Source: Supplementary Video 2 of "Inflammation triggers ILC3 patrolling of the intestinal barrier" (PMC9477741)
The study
The authors use intravital two-photon imaging of the small intestine in anaesthetised mice to study the behaviour of group 3 innate lymphoid cells (ILC3s), which can make the cytokine IL-22, and what influences it.

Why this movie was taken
It is part of the basic description of ILC3s in untreated mice; it shows an isolated lymphoid follicle (ILF) of the ileum, and a companion movie shows villi. The mouse is a bone marrow chimera: an irradiated wild-type host given a mixture of Rag2-/- Rorc-GFP Il22-TdT marrow (about 95%) and Actb-ECFP marrow (about 5%), about 7 weeks earlier. Green: Rorc-GFP, marking ILC3s (Rag2-/- donor cells cannot form T or B cells). Red: Il22-TdT, reporting Il22 expression; green and red together look yellow. Blue: Actb-ECFP donor cells, a mixture including B, T and myeloid cells. Single panel, 2D projection of a z-stack (typically 40-60 µm thick, 7 µm steps, 60 s intervals; the interval for this movie is not stated). A title card comes first. The clock ends at 19:20, probably min:s. Scale bar 30 µm.

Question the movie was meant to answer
Where are the cells of each colour in and around the follicle, which reporters do the green cells carry, and how do they behave over time?

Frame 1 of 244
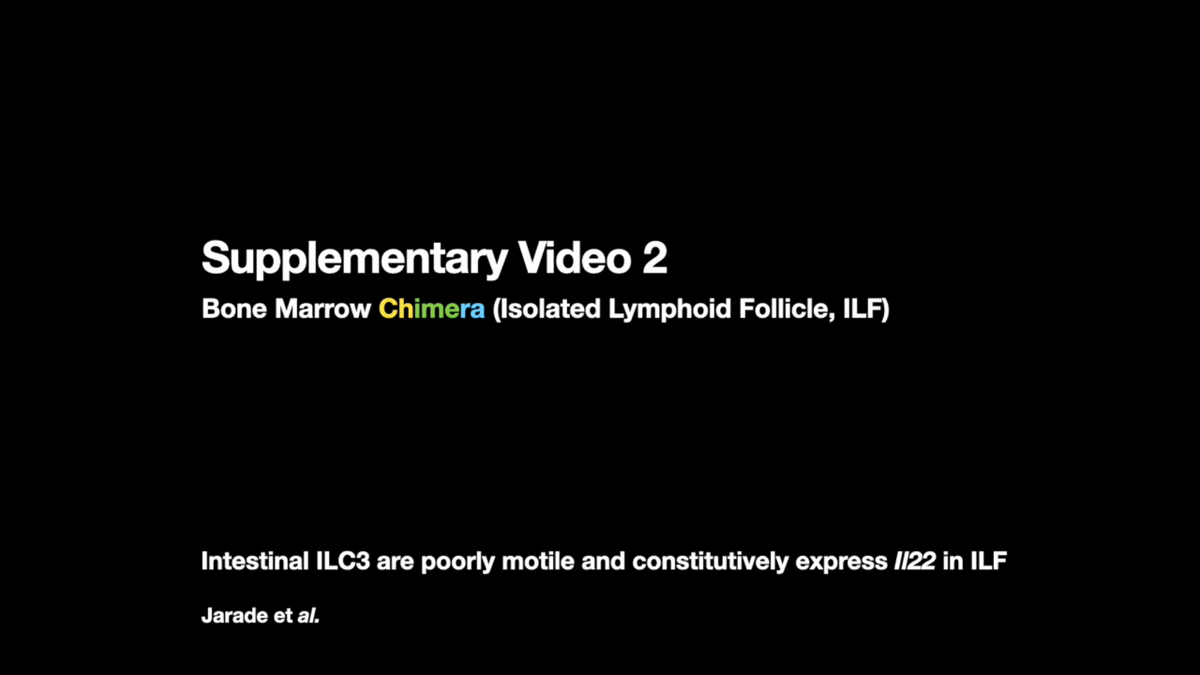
An isolated lymphoid follicle is a small lymphoid cluster in the wall of the ileum, where B cells gather on a stromal scaffold beneath a specialised epithelium. From other work, RORγt-expressing ILC3s help build and maintain these follicles: their lymphotoxin signals to stromal cells, which make chemokines that draw in lymphocytes. ILC3s can also release IL-22, which acts on epithelial cells to promote antimicrobial peptide production and barrier repair, typically under the influence of IL-23 and IL-1β from myeloid cells.

The chimera separates these partners. Rag2-/- marrow cannot make T or B cells, so Rorc-GFP here should mark ILC3s rather than Th17 cells, while Il22-TdT reports which of them express the Il22 gene, though not cytokine secretion. The sparse ECFP donor marrow supplies B, T and myeloid cells whose movement provides an internal comparison: if they migrate while ILC3s stay put, the tissue is alive and permissive for movement.

No tissue is visible yet; this frame is a title card, so it says nothing about the follicle's state. It gives the authors' conclusion, that ILC3s are poorly motile and constitutively express Il22, which the coming frames must support. The mouse is untreated, so they should show the baseline, although irradiation and reconstitution may have altered it.

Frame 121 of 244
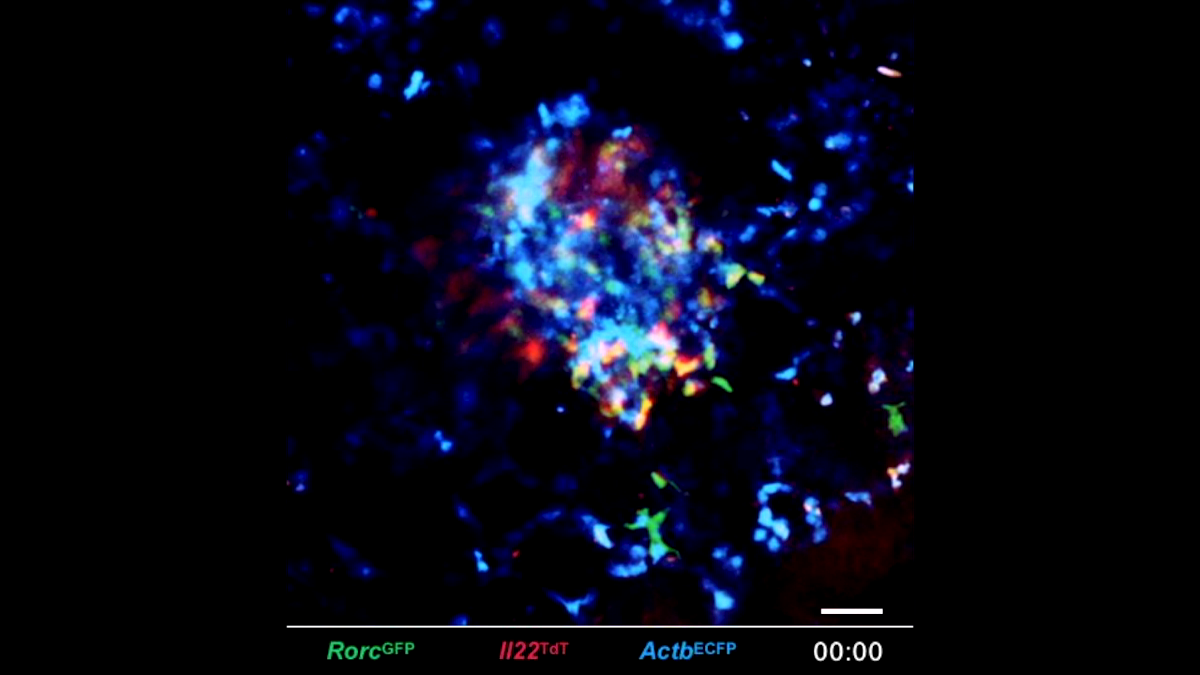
The follicle is already organised at the start of the clock: ECFP donor cells form a dense cluster roughly 110-140 µm wide and 165-175 µm long, and Rorc-GFP ILC3s are interspersed with them and particularly crowded at one end and along one flank. ECFP cells probably include many B cells here, since the Rag2-/- marrow cannot supply them, but ECFP does not identify cell type.

Many follicle ILC3s carry both GFP and Il22-TdT, so they have switched on Il22 without deliberate stimulation. Reporter level varies: an elongated cell at the follicle edge and branched GFP cells in the surrounding tissue show little TdT. Niche signals may be stronger inside the follicle; in other mice, IL-23-producing dendritic cells sit in isolated follicles and cryptopatches but not in villus or crypt lamina propria [PMC10770806]. That link is a guess here.

ECFP cells also register in the GFP signal, so within the cluster only cells whose GFP or GFP/TdT outweighs ECFP can be called ILC3s. Diffuse TdT-only patches, and pale cells outside the follicle that are positive in all three signals, may be autofluorescent. One time point cannot yet test motility or constitutive expression.

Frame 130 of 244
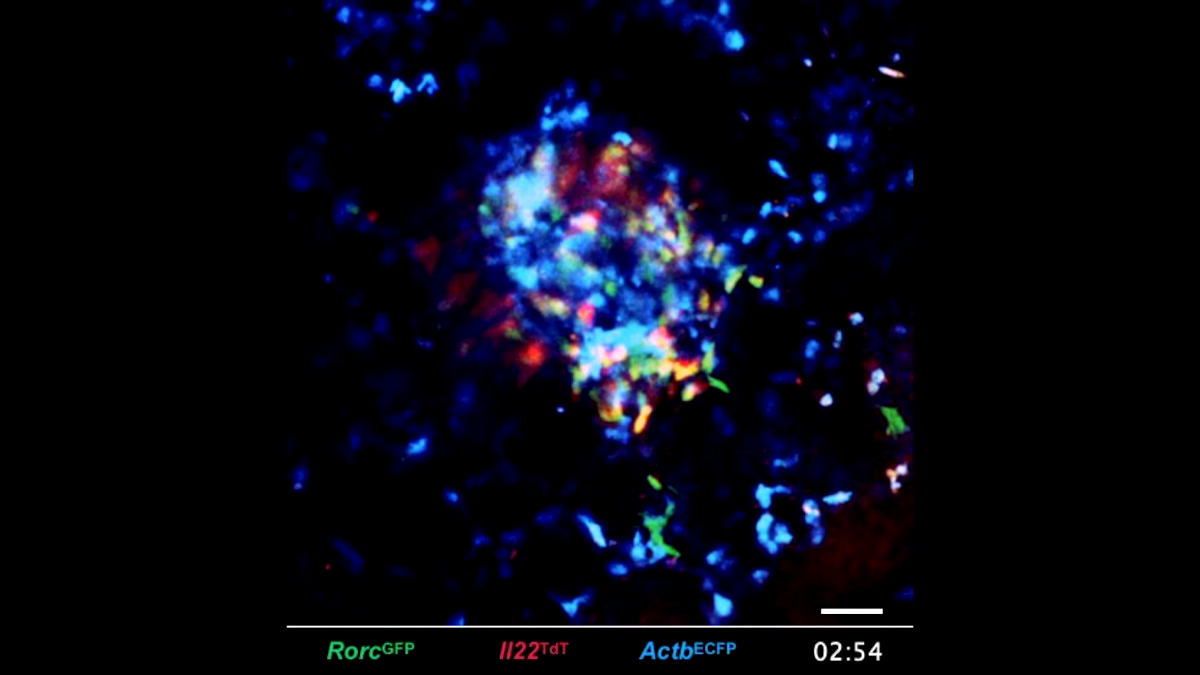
ILC3s hold their positions while ECFP donor cells migrate around them, an early sign that ILC3s are anchored in their niche rather than patrolling. Over nearly three minutes, the GFP/TdT cells at the follicle tip and the pair at its flank shift under 3 µm, mostly together with the tissue. One ECFP cell beside the follicle meanwhile stretches, covers about 16 µm and becomes compact, most of it in the first two minutes; another, farther out, crawls about 11 µm in even steps of roughly 4 µm/min toward a ring of ECFP cells. The tissue is therefore alive and permits movement, although some ECFP cells are also stationary.

Staying put does not mean being inert. The branched, TdT-low GFP cell beyond the follicle tip withdraws its side arm by about 8 µm and redirects other processes while its body stays in place, perhaps sampling its surroundings through actin-driven protrusion. ECFP cells change position against it, but a projection cannot prove contact. Adhesion to stroma or local chemokine retention could explain the anchoring.

The TdT pattern is unchanged, but minutes are too short to reveal much about Il22 regulation through a stable reporter protein.

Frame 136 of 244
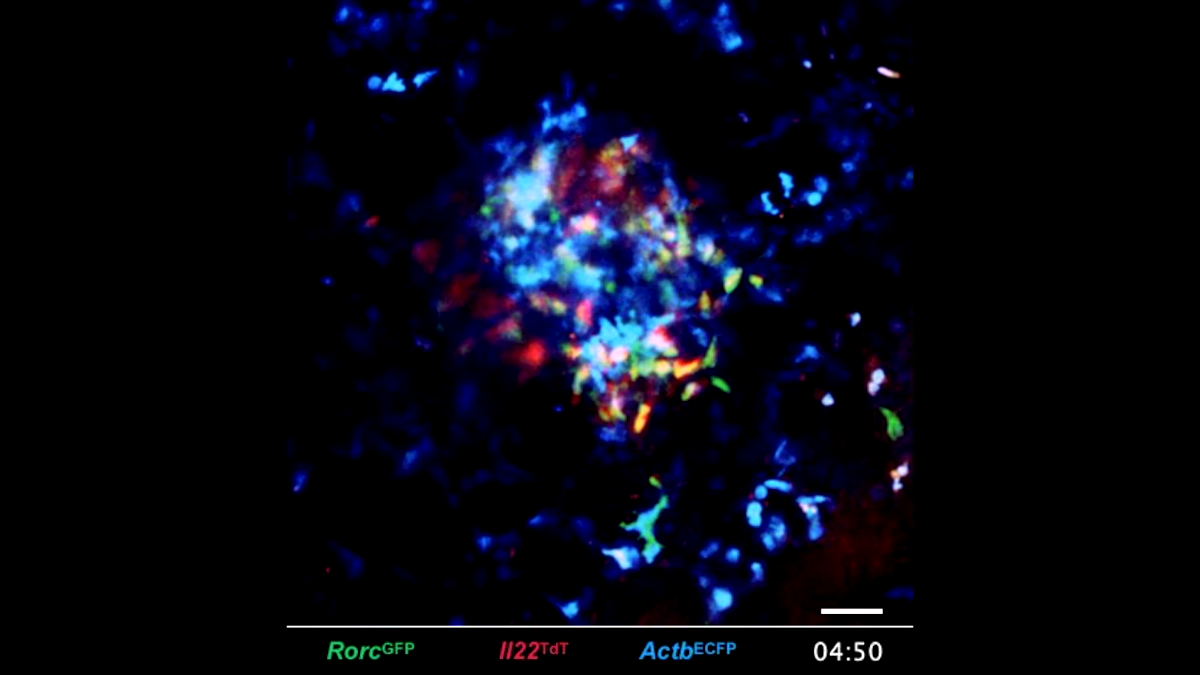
ILC3s stay anchored while neighbouring ECFP cells come to them, so encounters here seem to be driven mainly by the mobile cells. The bright GFP/TdT cell at the follicle tip and the flank pair keep their places for another two minutes. The TdT-low elongated cell at the edge shortens without leaving.

Below the follicle, an elongated ECFP cell apparently moves 10-15 µm in the first minute toward the branched GFP cell, then rounds up and slows beside it. Meanwhile ECFP signal spreads from the branched cell's base over much of its body and arms. The two reporters come from separate donors, so this is probably an ECFP cell crawling over or entwined with the ILC3; close stacking in depth is the alternative. Some of the process movement I credited to the ILC3 may therefore belong to that partner.

Inside the follicle, the ECFP cluster near the tip becomes more spiky, suggesting active protrusion among stationary ILC3s. The TdT pattern is essentially unchanged.

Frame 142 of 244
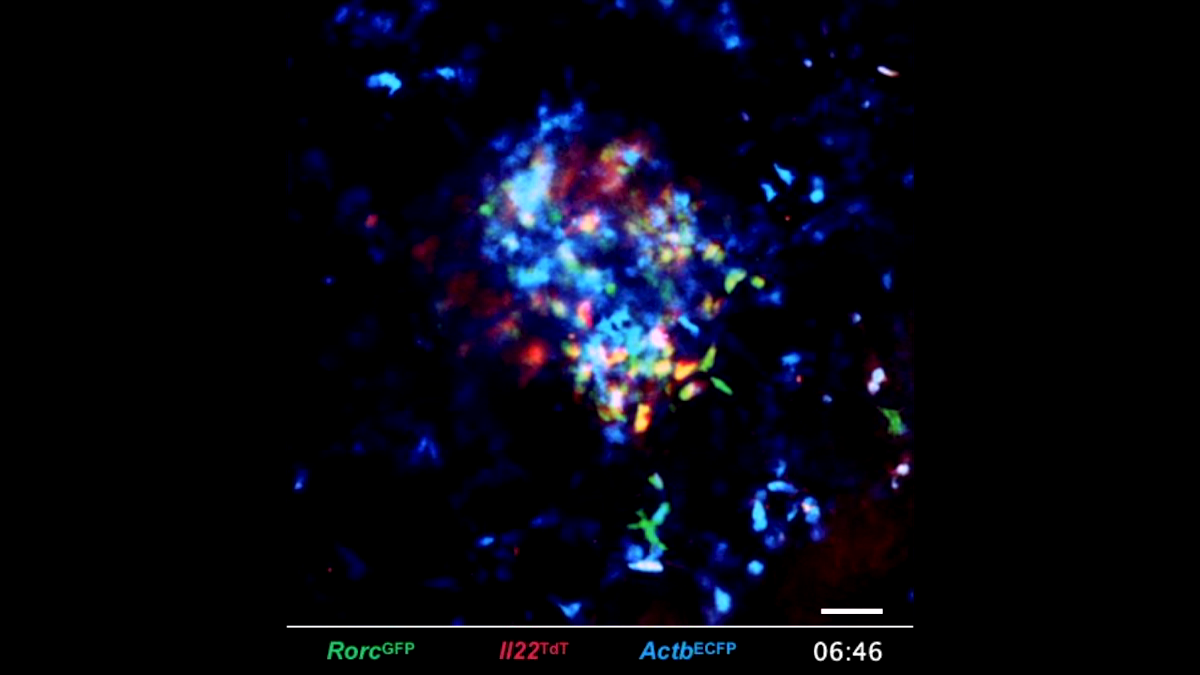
The mobile partner separates from the branched ILC3 beyond the follicle tip, which supports two distinct, transiently associated cells. Within a minute ECFP clears from the ILC3's lower body, and by the end it remains mainly along one upper arm, with other ECFP cells gathered at the base. A single cell climbing over the ILC3 would explain this, though separation in depth is possible. The exposed GFP body sits where it was and bears several short processes, so the ILC3 does have its own branched shape.

A second encounter starts in the same first minute: ECFP appears on the small GFP cell between the branched ILC3 and the follicle, first on the side facing away from the follicle, while ECFP still covers the branched cell's arm. This is therefore probably another ECFP cell.

Another GFP cell, far from the follicle, reshapes its edges without relocating, while the follicle-tip and flank ILC3s hold position. An ECFP cell in the surrounding tissue stretches, then contracts about 11 µm nearer the follicle.

Nearby ECFP cells stay arranged in a ring, probably in lamina propria around an unlabelled crypt, so anatomy may confine some donor cells too. TdT remains essentially unchanged.

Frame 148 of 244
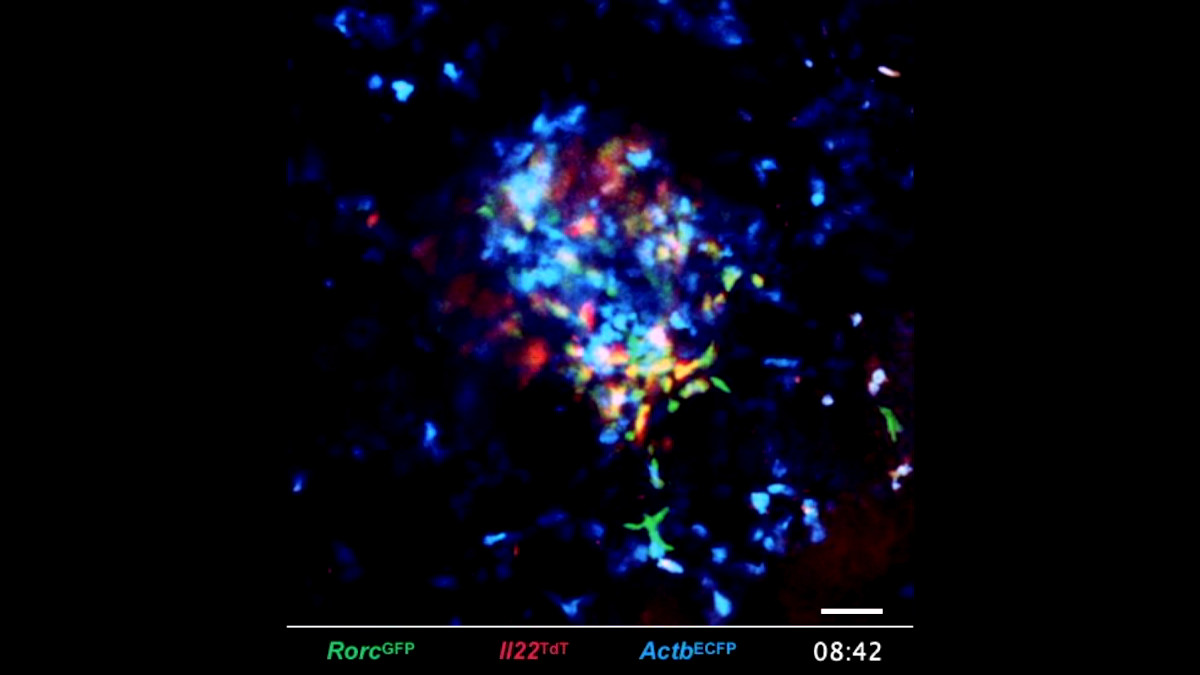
The branched ILC3 beyond the follicle tip outlasts its visitor. ECFP retreats along the upper arm during the first minute and is gone from it by the end, leaving a GFP process in the same place, so that arm belongs to the ILC3. The cell body stays put while its side arm lengthens, and ECFP persists only at its base. This supports brief contact, or close passage, between a mobile cell and a resident one.

On the small GFP cell between it and the follicle, the ECFP already present works toward the follicle-facing end in the first minute, then lies along the cell with GFP showing at both ends. Some still lines the branched cell's arm at the start, so this is a second ECFP cell, not the first one moving on. The GFP at the follicle-facing end is new, either a process or another cell coming into depth.

At the follicle tip, the bright GFP/TdT ILC3 becomes longer and thinner without leaving. Several small GFP or TdT spots appear around it together late on, which could be extending processes or a slight depth shift; I would not call it recruitment. ECFP cells elsewhere keep stretching, rounding and separating, while the overall TdT distribution holds.

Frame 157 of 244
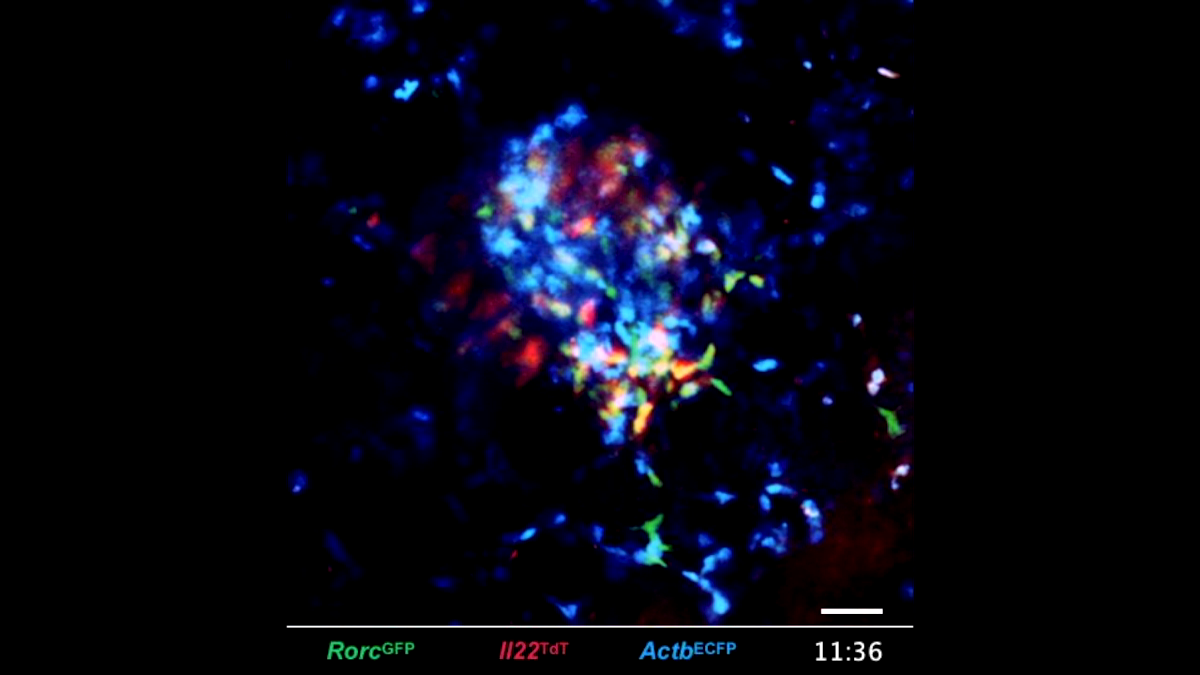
Mobile donor cells keep reaching and leaving ILC3s that stay in place. An ECFP cell in the ring around the presumed crypt stretches, then travels about 18 µm out of it in three minutes (about 6 µm/min). The ring therefore does not hold every cell, which limits my earlier suggestion of anatomical confinement.

ECFP now spreads from the branched ILC3's base over its lower body again, which suggests a renewed contact or close passage. Another ECFP cell beside that base instead moves about 13 µm away and joins other donor cells. The ILC3 draws its side arm down to a faint thread but keeps its position. At the small GFP cell nearer the follicle, ECFP signal shifts to the follicle-facing side while GFP barely moves, again pointing to two cells.

The follicle-tip ILC3 thickens again without leaving. The small spots around it dim or flicker, one GFP spot staying in the same place throughout, which fits structures moving slightly in depth better than cells being recruited. TdT remains broadly unchanged, with no visible sign that these encounters quickly alter Il22 reporter levels.

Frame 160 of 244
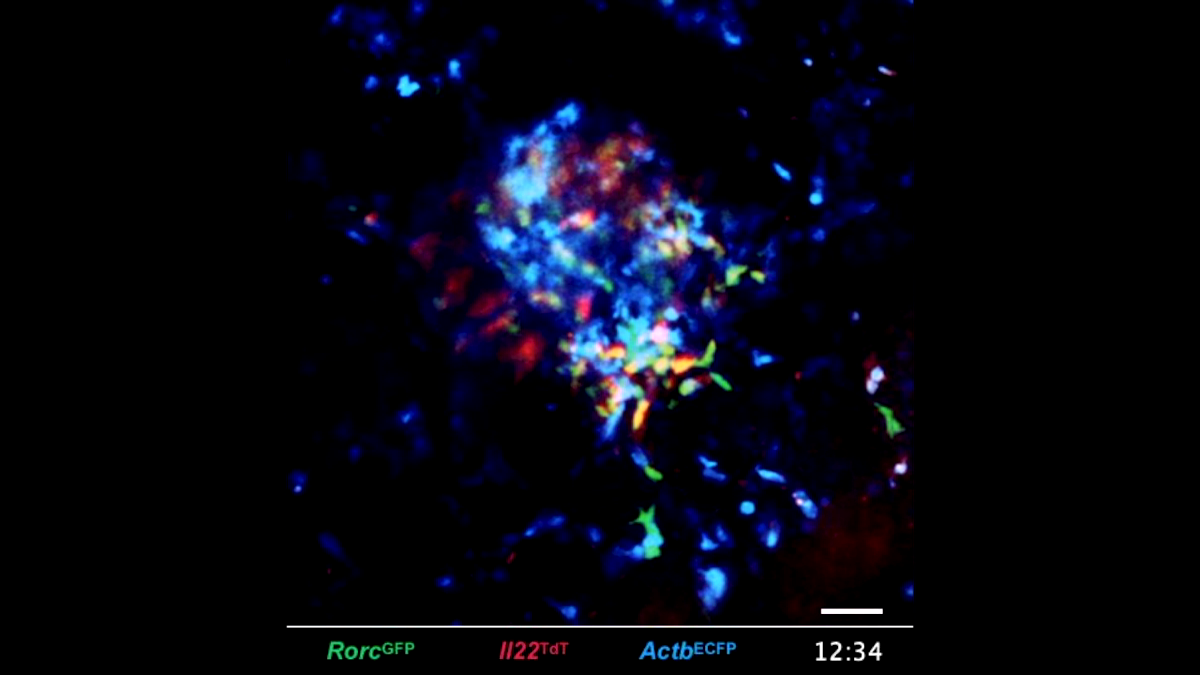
The gut wall lurches within this minute, so much of the apparent donor-cell rearrangement is tissue movement. The follicle shifts about 2-2.5 µm, the branched ILC3 and the small GFP cell 3-4 µm, the ring around the presumed crypt 6-8 µm, and the large ECFP cell below the ring about 9 µm, all broadly the same way. The tissue is deforming unevenly, as muscle contraction or peristalsis would do, and depth has probably changed too. A rounded ECFP cell now sits apart from the ring and a bulky ECFP mass replaces a chain, but displacement and overlap could explain both; neither shows crawling or clustering.

The ILC3s keep their arrangement through the shift. The branched ILC3 loses its lower processes from view and shows two short ones at its follicle-facing end, while its side arm remains a faint thread. ECFP overlies its mid-body, leaving GFP exposed at the base. The small GFP cell keeps its ECFP neighbour end to end, so some associations outlast a minute.

At the follicle tip, an ECFP cell elongates to nearly 20 µm beside the stationary GFP/TdT ILC3. The shared motion there is only about 2 µm, so this is genuine shape change. TdT distribution is essentially unchanged.

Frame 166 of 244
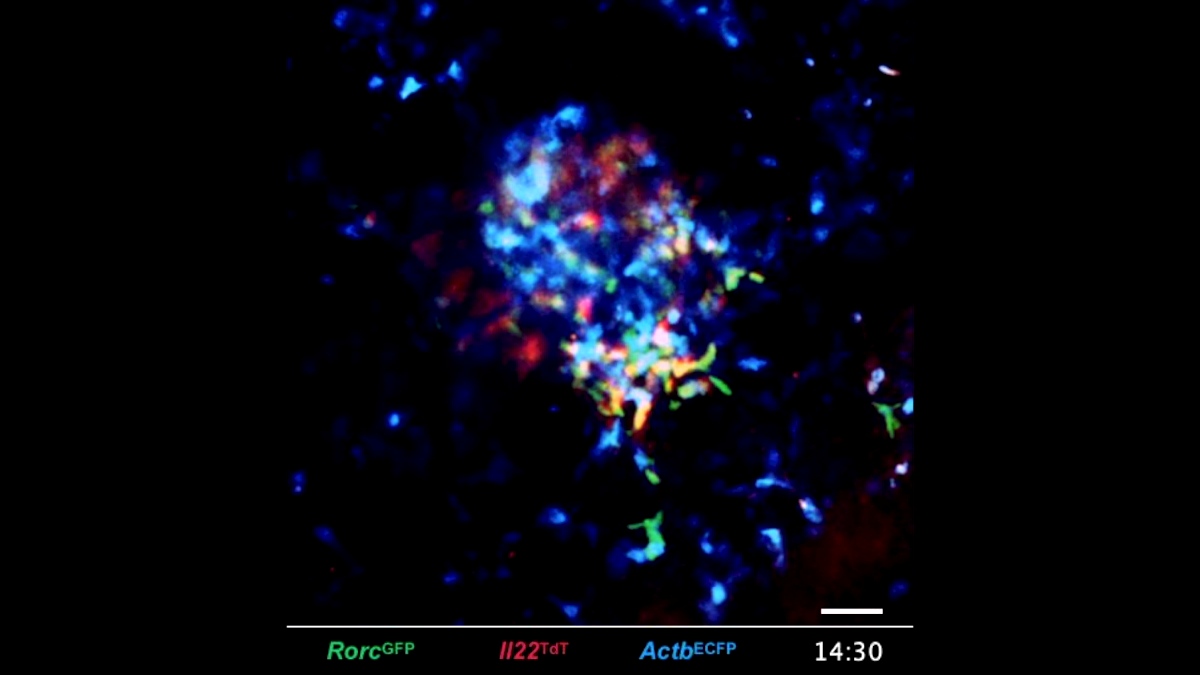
The ILC3s stay put as the displaced tissue settles partly back: the presumed crypt ring and the large ECFP cell below it return about 3-5 µm toward their former places in two minutes. The bulky mass there becomes a compact cell again, so that change was at least partly mechanical.

The branched ILC3 fills out its side arm from a faint thread to a solid process about 8-9 µm long without moving its body, perhaps by actin-driven extension, although return into depth could add to this. Its ECFP neighbour slides from mid-body to the base and off to one side. The distant GFP cell changes from a spindle to a multi-armed shape as an ECFP cell appears nearby, though one coincidence cannot show a response.

ECFP cells still relocate more than the tissue does. The elongated one beside the follicle-tip ILC3 shifts about 6 µm outward and becomes star-shaped, leaving the ILC3 behind. A second donor cell, inside the follicle, slides onto that ILC3's inner end by the close. The rounded ring cell stretches and apparently joins a neighbour about 15 µm away.

TdT distribution is essentially unchanged.

